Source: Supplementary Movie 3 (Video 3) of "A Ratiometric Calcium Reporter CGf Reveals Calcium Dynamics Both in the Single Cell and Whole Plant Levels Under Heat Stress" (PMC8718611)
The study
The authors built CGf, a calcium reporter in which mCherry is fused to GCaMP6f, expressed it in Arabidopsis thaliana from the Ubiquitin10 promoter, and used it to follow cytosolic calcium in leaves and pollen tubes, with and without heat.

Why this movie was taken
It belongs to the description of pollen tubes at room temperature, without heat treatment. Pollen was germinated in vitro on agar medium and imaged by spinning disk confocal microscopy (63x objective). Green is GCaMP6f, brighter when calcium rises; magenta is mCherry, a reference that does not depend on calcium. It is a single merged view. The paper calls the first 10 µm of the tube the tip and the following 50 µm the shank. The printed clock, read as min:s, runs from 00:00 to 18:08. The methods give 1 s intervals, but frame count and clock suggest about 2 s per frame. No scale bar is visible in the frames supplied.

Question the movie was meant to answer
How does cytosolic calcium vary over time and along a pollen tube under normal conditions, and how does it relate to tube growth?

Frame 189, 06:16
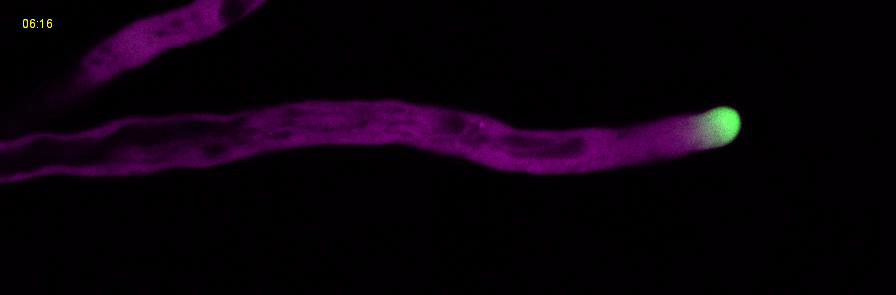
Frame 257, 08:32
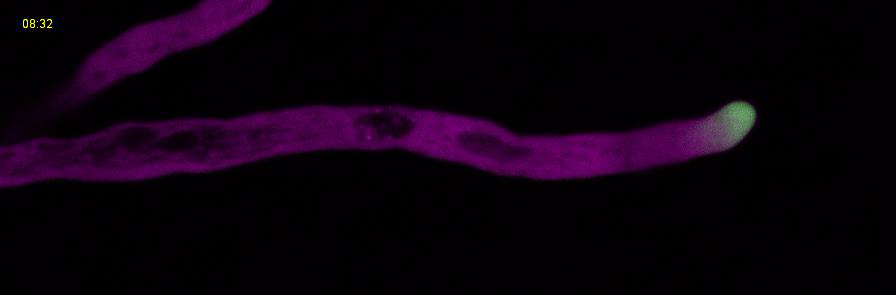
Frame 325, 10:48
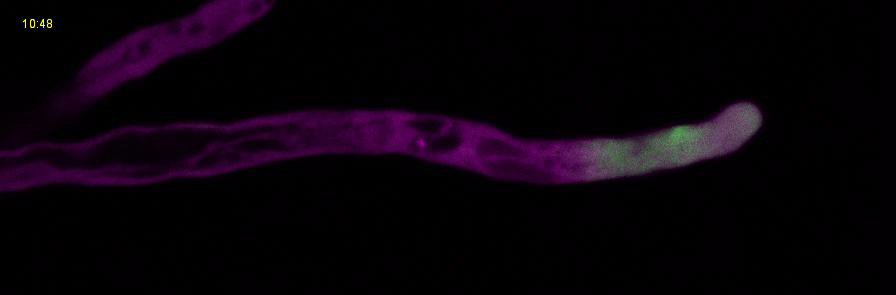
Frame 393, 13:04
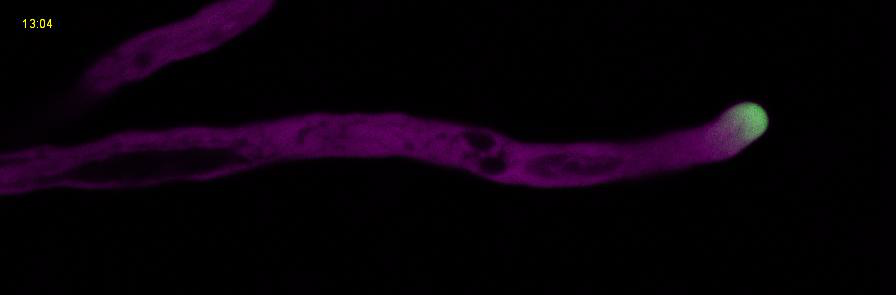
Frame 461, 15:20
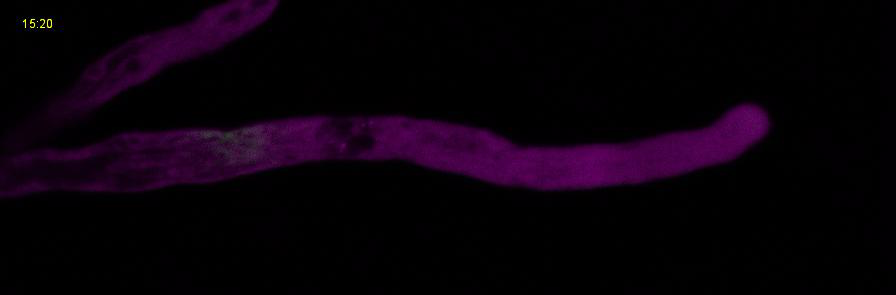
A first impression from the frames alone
Calcium appears to move tipward, from the shank into an empty apex. Seen: at 10:44 a patch lies three to four tube widths back while the apex is empty. At 10:46 a brighter spot lies about two widths back, and at 10:48 the signal reaches the dome while the shank still exceeds it. By 10:52 the far patch has faded and two spots on opposite flanks remain nearer the tip. At 14:50 and 16:14 patches just behind the dome also brighten before it does. Known: the usual view places entry at the apical membrane. Inference: some apical pulses in a stalled tube may start behind the tip, by calcium-triggered release or sequential channel opening. Successive independent sources could mimic spread.

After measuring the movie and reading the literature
No sign that shank flashes trigger tip pulses
In one stalled pollen tube, calcium once flashed at separate spots progressively nearer the tip, but across the stalled phase only 12 of 38 tip pulses followed such a flash, no more than chance, and the paper already describes these flashes as flickers not synchronised with the tip.

A pollen tube normally keeps its highest calcium at the growing apex. Here growth slows almost to a stop after about frame 260, and the apex then fires pulses about every 8 frames, or 16 s, like the 17 s spikes known on growth arrest. The first reader saw calcium appear far behind an empty apex and reach the dome a few frames later.

The pixels confirm that order. The last 20 µm is dark at frame 322. At 323 a patch stands about 16 µm back, at 324 a brighter one about 9 µm back with the apex near baseline, and at 325 the dome lights up. The reference channel and the neighbouring tube are steady and nothing is clipped. The same burst holds a weaker look-alike at 332-333, where apex and patch begin in the same frame and the patch is brighter.

What could not be tested comes first: order within 2 s, and which membrane supplies the calcium.

The order does not show movement. At 325 three maxima coexist, and the far patch is brighter than at 324, which a single front would not do. Diffusion from frame 324 alone predicts no apical maximum. I infer separate sources.

Triggering is not supported beyond this burst. Twelve of 38 apical rises follow a patch within three frames, against 27% by chance (p=0.28). Patch onsets are spread over the apical cycle (11 onsets, p=0.81), and the ten intervals holding a patch are not shorter. After 323 the apex rose 7 frames after its previous rise, the usual interval. Lags of one to three frames lie within the null, though the test would miss weak or occasional coupling. Against this reading, 8 of 12 onsets were followed by an apical crossing in one to three frames (uncorrected p=0.03), and two shank bands correlate at four frames among 72 tests. The reader's two other examples are weak, because the apex was already active.

In the heat-arrested tube of Video 5, patches do not lead apical rises; they start as the apex falls (8 onsets, p=0.005). The main tube gives mixed evidence for that. The Video 4 tube has patches but an apex that stays bright.

The paper calls the patches flickers, plots this tube in Fig. 5, and says they do not appear synchronised with the tip. My tests agree for this tube. What is left is one ordered burst.

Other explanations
1. Calcium-triggered spread or sequential channel opening from shank to apex in this burst: about 15%. For: order 16, 9, 0 µm over 323-325 and the 332-333 look-alike. Against: far-source re-brightening, apical rise on schedule, no excess over the movie. Not excluded for this one burst; a fast wave could cross 16 µm between frames.
2. Passive diffusion of calcium or bound reporter: partial contributor. It may raise levels between sources but does not make the apical maximum in the model.
3. A shared upstream change (for example membrane voltage): about 9%. For: the whole zone falls together from 329 to 331, and lag-0 correlation is 0.16 against a bound of 0.12, though apical spill into the band could do that. No voltage readout exists.
4. Focus, illumination, saturation or splicing: under 1%.
5. Streaming of calcium-rich cytoplasm: unlikely. Patches change brightness nearly in place and new maxima appear elsewhere.

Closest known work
PMC8718611 (source, opened) is nearest: same tube, same patches, called flickers and judged unsynchronised. New here is only a frame-by-frame order for one burst and a lag test, which agrees with the authors for this tube.
PMC5853864 (Damineli 2017, opened in passages): tip calcium spikes on growth arrest, period 17.2 +/- 5.0 s; mine is 8 frames, about 16 s. It measures bands from 1.5 to 21.5 µm and reports amplitude falling from tip to shank; the passages read do not mention subapical starts.
PMC7529407 (LINC complex, opened in passages): after hydrogen peroxide, calcium rises at the apex and spreads DOWN the shank before burst, the opposite direction.
A slow calcium wave in Papaver pollen tubes is a lead from memory; the search did not retrieve it. Keinath 2015 and Diao 2018, cited by the source for flickers, were not found and not read.

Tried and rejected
A single travelling front (separate maxima and re-brightening). Diffusion alone into the dome. Patches shortening the apical interval. Patches preceding apical rises above chance, with the contrary p=0.03 and the +4-frame correlations reported. Illumination, focus or saturation. Alternation of apex and patch as a general rule: seen in Video 5, mixed in the main tube. The first crop cut off the dome and was replaced by a check.

